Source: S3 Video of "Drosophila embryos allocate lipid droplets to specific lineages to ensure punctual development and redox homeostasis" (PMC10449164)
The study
The authors ask why early Drosophila embryos distribute their lipid droplets (fat stores) unevenly between the peripheral cells and the central yolk cell. They use mutants in different lipid droplet proteins, including Jabba and Klar, a cofactor of the microtubule motors.

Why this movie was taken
It is one of three matching movies (wild type, Jabba mutant, klar mutant) comparing lipid droplets in living embryos at Stage 5 (cellularization). This one is klar mutant (allele klar YG3). The embryo was injected with BODIPY 493/503 to label lipid droplets and SPY-tubulin to label microtubules. The colours are not stated; from the frames, droplets appear to be orange-yellow and microtubules magenta. Single panel, laser scanning confocal, 1 frame per 2 s, 2 min in total. The field spans about 5 blastoderm nuclei with their microtubules; apical side and eggshell towards the top, basal side and presumptive yolk cell towards the bottom. The scale bar is unlabelled; 5 µm in the matching figure stills.

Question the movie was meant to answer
Where are the lipid droplets relative to the microtubules in this mutant, and how, if at all, do they move?

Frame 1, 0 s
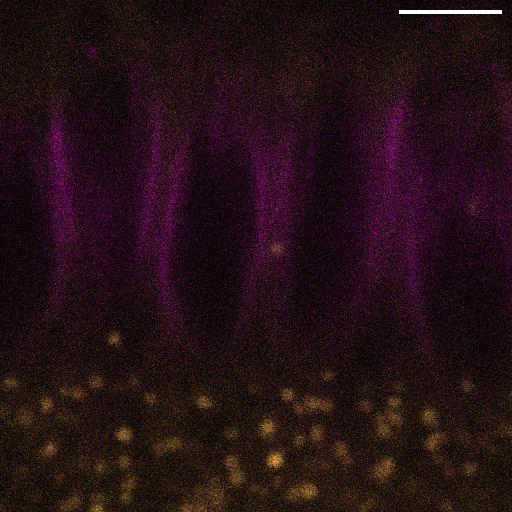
The embryo is a syncytium in the process of becoming an epithelium: plasma membrane grows inward between the cortical nuclei, and whatever lies below will stay in the yolk cell. Each nucleus sits in a basket of microtubules which, from other work, have minus ends at the apical centrosomes and plus ends pointing basally. On these tracks wild-type lipid droplets shuttle both ways, carried by kinesin-1 toward the yolk and dynein toward the apical side, with Klar regulating the balance. From other work, net transport is basal during cellularization in wild type and in this klar allele alike; the mutant's defect in overall droplet position shows later, when droplets fail to return apically during gastrulation (PMC3051913). Basal fat at this stage is therefore not by itself a mutant phenotype.

At this moment the tracks look well formed: SPY-tubulin marks long apical-basal bundles flanking dark, elongated nuclei, so the loss of Klar has not grossly disrupted them. Nearly all BODIPY-labelled droplets, single or in small groups, lie basal to the visible bundles, in the presumptive yolk region. Only rare droplets sit higher, including one between two nuclei, within the microtubule signal. Dim or sparse microtubules could extend deeper undetected, so the yolk droplets need not be off the tracks. One frame cannot show how droplets came to lie here or whether they are moving.

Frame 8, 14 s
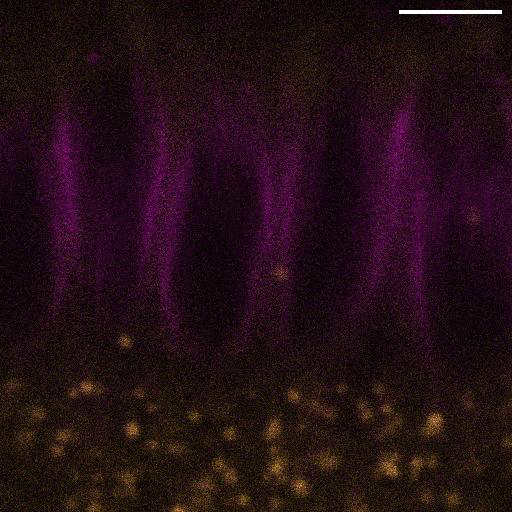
Tracks apparently remain usable without functional Klar. The droplet between two nuclei, within the SPY-tubulin signal, moves basally by about 1.2 µm (taking the bar as 5 µm). It goes in two quick steps, one at the start and one around 10-12 s, separated by a near pause. The neighbouring bundles shift basally by only about 0.2 µm, so tissue or stage drift explains little of this. A stop-and-go run parallel to the microtubules suggests motor transport, probably kinesin-1 toward plus ends, although one droplet cannot exclude flow or diffusion. The dimmer droplet higher up also sinks, by about 0.5 µm, too little to call a run.

The main population behaves differently: droplets in the presumptive yolk region jostle, and small groups loosen or leave the focal plane, but none is seen climbing into the microtubule baskets. A basal bias is expected at this stage, when wild-type droplets also move inward on balance, so it cannot yet be assigned to the mutation; 14 s is also too short to separate biased transport from rare engagement with the tracks.

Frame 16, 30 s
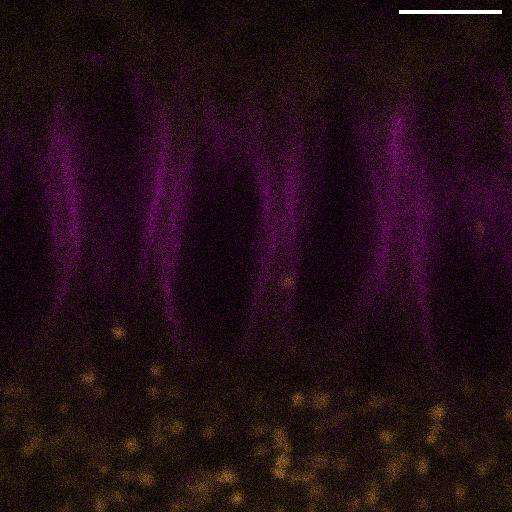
The droplet between two nuclei loses its one-way course. It moves basally by about 0.5 µm until 20 s, drifts back apically by about 0.4 µm by 26 s, then dips again. It stays within the SPY-tubulin signal while the bundles shift basally by only about 0.2 µm. Small reversals could come from opposing motors, but also from diffusion of a loosely held droplet, so they weaken the earlier suggestion of a kinesin-driven run. The dimmer, higher droplet sinks another 0.5 µm, slowly, and nearly half of that is shared with the bundles.

The presumptive yolk cell keeps nearly all the fat, yet without functional Klar its droplets are not frozen. The one nearest the baskets rises by about 0.4 µm after 24 s, against the drift of the bundles and still rising at 30 s, and another nearby appears to climb about 1 µm, if it is the same droplet throughout. Apical displacement is therefore still possible, but these moves are short so far and neither droplet has clearly entered a basket. Droplets may engage the tracks only rarely or briefly.

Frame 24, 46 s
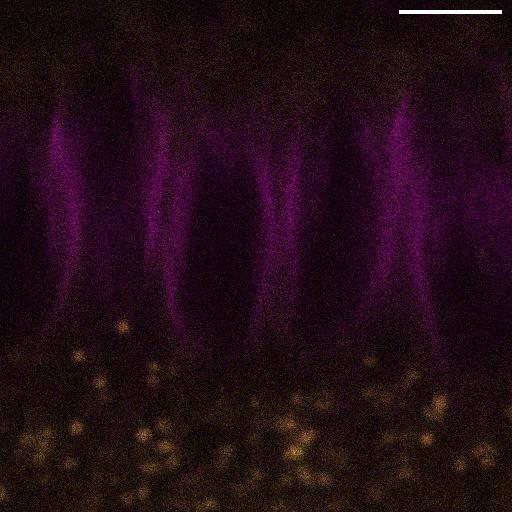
Without functional Klar, droplets still make fast moves in both directions. Inside the basket, the droplet between two nuclei edges apically until 36 s, then drops more than 1 µm basally by 40 s. As it fades, faint spots trail along the bundle to about 3 µm below its starting point, and all are lost by 44 s. This is probably a fast kinesin-driven run toward plus ends, or a run combined with leaving the optical section; separate dim droplets could also make up the trail. The dimmer droplet reverses its slow sinking slightly, then drops over 1 µm after 40 s while fading.

In the presumptive yolk cell, the most apical droplet climbs another 0.7 µm to 38 s, above the lowest visible end of the second bundle, then slips back about 0.4 µm. A droplet beneath the leftmost bundle climbs about 1.5 µm from 38 to 44 s, and two below the rightmost baskets rise about 1 and 1.5 µm between 40 and 44 s, then nearly stop. Other neighbours hold still, so bulk flow is unlikely. Pace and stop-start pattern suggest dynein on microtubules too sparse to resolve here, though diffusion or local flow could contribute. Apical moves are thus longer than they first seemed, yet the fat stays basal.

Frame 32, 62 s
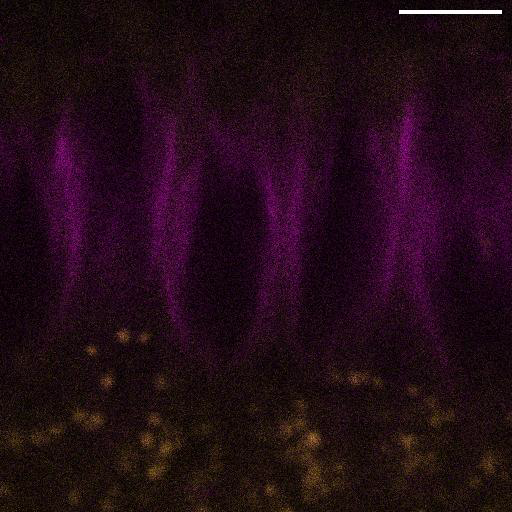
Without functional Klar, droplets in the presumptive yolk cell still move individually in both directions, but now stall at the base of the microtubule baskets. Beneath the two leftmost baskets a close pair splits: one droplet climbs about 1.3 µm in two quick steps (46-48 s and 52-54 s), then halts beside the most apical yolk droplet, which has sunk about 0.4 µm by 50 s, while its partner barely moves. Such separation favours motor-driven runs over bulk flow, although diffusion remains possible.

Between the two rightmost bundles, a small group rises about 1.2 µm while drifting sideways, as a higher droplet sinks about 1 µm. They meet in a row just below the visible SPY-tubulin bundles and hardly move after 60 s. The row may mark where tracks or motors hand over poorly, or a physical barrier, or simply coincidence. A dim droplet inside the rightmost basket reappears and edges apically by about 0.6 µm, so rare droplets there remain mobile. The bundles drift by only about 0.2-0.3 µm, basally and sideways. The droplets' basal position therefore does not reflect immobility; brief runs, or the inward bias normal for this stage, could maintain it.

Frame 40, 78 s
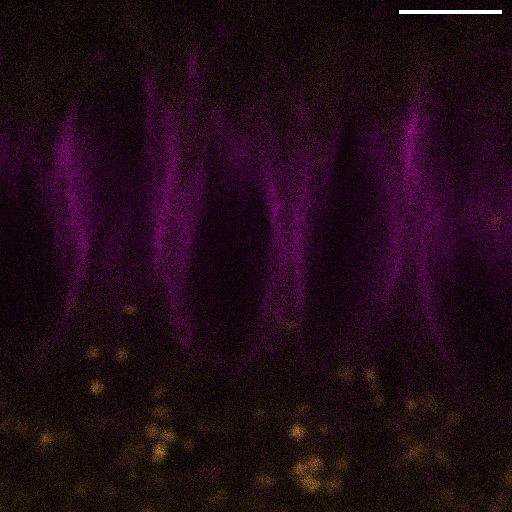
Without functional Klar, some droplets do move apically within the microtubule baskets. Between the two leftmost bundles, one of a paused pair jumps about 1.2 µm apically between 76 and 78 s, ending above the lowest visible SPY-tubulin ends, as a neighbour briefly did at 38 s. That brighter neighbour has sunk about 1.2 µm since 64 s. Such opposite motion argues against shared flow and suggests dynein acting on one droplet; kinesin or loose diffusion could move the other.

Deeper in the rightmost basket, the dim droplet waits until 70 s, then climbs about 1.1 µm by 76 s, while nearby bundles shift slightly basally. High beside the central bundle a faint droplet also rises, by about 1 µm from 62 to 78 s, so apical travel is not confined to the basket bases. Another dim droplet appears near the base of that bundle at about 66 s and hovers there; it may have come from outside the optical section.

The row below the right bundles breaks up as one droplet sinks almost 1 µm, which weakens the idea of a fixed barrier. Most fat still remains basal, so entry is probably rare rather than impossible.

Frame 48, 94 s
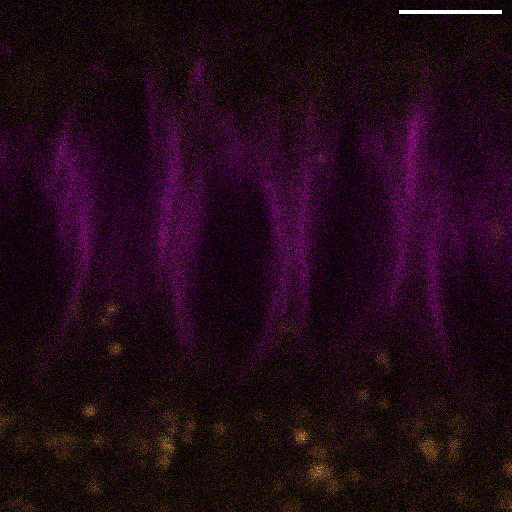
Gains made inside the baskets are largely held, but further apical travel is slow. The droplet that jumped between the two leftmost bundles slips back about 0.5 µm by 80 s, slowly regains that height, and shifts nearly 1 µm sideways toward the left bundle; as the bundles edge basally, it comes to lie deeper in the basket. Two nearby droplets slip back with it at 80 s, so local flow may explain that dip. The deepest of the four then keeps sinking, by about 1.1 µm overall.

At 92-94 s one lower droplet disappears as another appears beside the stalled one. If they are the same, it ran about 2 µm apically in 2 s, fast enough to suggest dynein, but entry from another focal plane is equally possible.

Below the right bundles, one droplet rises about 0.9 µm by 84 s and halts, while its neighbour sinks about 1 µm in steps. The faint droplet high beside the central bundle keeps its new height, and other faint droplets inside the baskets stay put or sink slightly. Transport without functional Klar thus probably works in both directions, while most fat remains basal.

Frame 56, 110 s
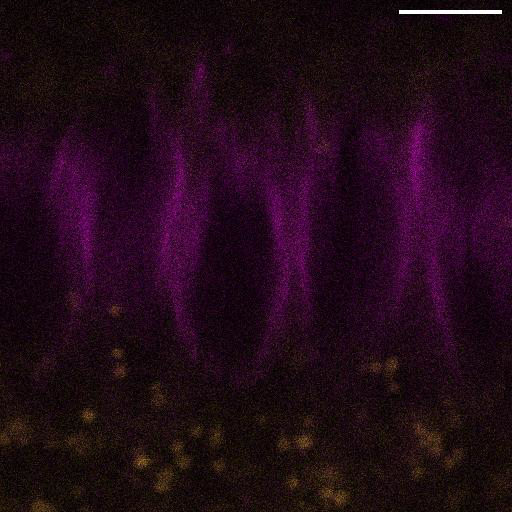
Without functional Klar, basal steps return some droplets between the two leftmost microtubule bundles toward the yolk. The lower of the close pair sinks about 1.6 µm in two steps (96-100 s and 104-108 s), separated by a pause. The droplet below drops about 1.1 µm in the first step only, while the topmost neighbour, which jumped at 78 s, hardly moves and so keeps its place in the basket. This unequal, stop-and-go motion suggests kinesin-driven runs more than shared flow, though release and diffusion remain possible. A dim droplet at the base of the central bundle also seems to drop about 1.5 µm by 100 s and then stall.

Apical transport continues elsewhere. Below the right bundles, one droplet appears to jump about 1.5 µm between 104 and 108 s, probably by dynein, joining a higher droplet that has stayed put; a third rises about 0.8 µm. Another leaves a loosening yolk group, climbs about 1 µm by 104 s and halts. The SPY-tubulin bundles shift basally by only about 0.2-0.3 µm, too little to produce these moves. Both directions therefore remain active, but most runs end near the basket bases, and most fat stays in the presumptive yolk cell.

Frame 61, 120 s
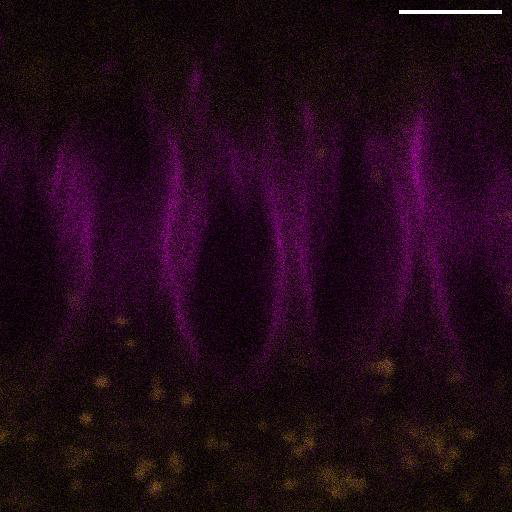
Without functional Klar, individual droplets still make fast apical runs as the recording ends, but these stop short of the baskets. In the presumptive yolk cell below the second bundle, one droplet is nearly still until 116 s, then apparently climbs about 1.6 µm by 120 s, while its closest companion barely rises. Beneath the rightmost bundle another rises about 0.9 µm in the last 2 s. These bursts fit dynein better than shared flow, although tracking between frames leaves some doubt.

Between the two leftmost bundles, three neighbours move independently: the middle one rises about 0.5 µm by 114 s and stalls, the top one sinks about 0.5 µm after 116 s but stays inside the basket, and the lowest sinks about 0.5 µm by 116 s while sliding about 1 µm sideways. Below the right bundles, two stalled droplets converge without gaining height.

Over two minutes, SPY-tubulin tracks persist while shifting about 1.4 µm basally, and droplets move both ways, yet most fat stays basal. Immobility is therefore not the reason. Because wild-type droplets also lie mostly basal at this stage, the position alone cannot be blamed on loss of Klar; any defect would have to show in how often, how far and how fast droplets run.

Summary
In the cellularizing embryo, each nucleus sits in a microtubule basket that can serve as a track system. From other work, kinesin-1 moves droplets basally along it, dynein moves them apically, and Klar regulates the two. In this klar mutant the SPY-tubulin baskets persist for all 120 s, shifting about 1.4 µm basally and 1 µm sideways, and most BODIPY-labelled fat stays basal to them. One droplet between two nuclei moves basally in steps (0-14 s), wavers until about 36 s, then drops fast along its bundle and is lost by 44 s. The most apical yolk droplet climbs about 1.1 µm from 24 to 38 s and slips back. Other yolk droplets make separate apical moves of about 1-1.5 µm from 38 s, and some stall at the basket bases by 62 s. A faint droplet high beside the central bundle climbs about 1 µm (62-78 s). Another jumps into the leftmost basket at 76-78 s and stays there, while neighbours sink in steps by 108 s. Last apparent apical runs come at 116-120 s. The mutant droplets are therefore mobile, probably through both motors, but few gain lasting apical ground.

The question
Answered partly. Location is clear: at 0, 30, 62, 94 and 120 s most droplets lie in the presumptive yolk region, below the visible bundles, with a few near the bases and a few faint ones within the baskets. Movement is less certain. Individual stop-and-go moves in both directions, often beside still neighbours (38-44, 76-78, 96-108 s), favour motors over shared flow. However, 2 s sampling, one optical section and uncertain droplet identities leave diffusion and mistracking possible, and across all droplets successive 2 s displacements show almost no persistence. The basal position is not itself evidence of a Klar defect: wild-type and klar YG3 droplets both move inward during cellularization, and klar YG3 droplets fail only to return during gastrulation (PMC3051913). The matching wild-type movie also shows most fat basal, although with more droplets inside the baskets; one embryo each, not matched for exact age, cannot make that a mutant effect. Run statistics from several staged embryos are needed.

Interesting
1. Uneven approach to the baskets. Droplets collect below the leftmost nucleus and near the right bundles throughout, but few approach the nucleus between the second and third bundles. Local tracks could differ, or that nucleus and other organelles could fill the space. Confidence is moderate for the pattern in this section and low for the cause, because one section may miss droplets. Volumetric imaging with nuclear, ER, yolk and membrane markers would test it.

2. Baskets and fat shift basally together. From 0 to 120 s, whole bundles, not just their ends, move about 1.4 µm basally, and the upper edge of the yolk droplet band recedes by a similar amount, so the gap between them hardly changes. Descending nuclei could push both, or the embryo could drift in the field. Confidence is high for the shift and low for the cause: the Jabba mutant movie shows a similar basal shift, the wild-type one almost none. The yolk band also dims, probably through bleaching or focus change. An eggshell reference with nuclear and membrane markers would separate these.

3. A droplet high in a basket appears to climb and then park. The faint one beside the central bundle rises about 1 µm from 62 to 78 s, gains up to 0.5 µm more by about 110 s, then stays near that height while the bundles shift basally. It could be carried by dynein and then tethered, or stalled by opposing motors. Confidence is moderate for the climb, given its weak signal, and low for the cause. Faster 3D tracking, with brief microtubule depolymerization or motor inhibition, would test this.

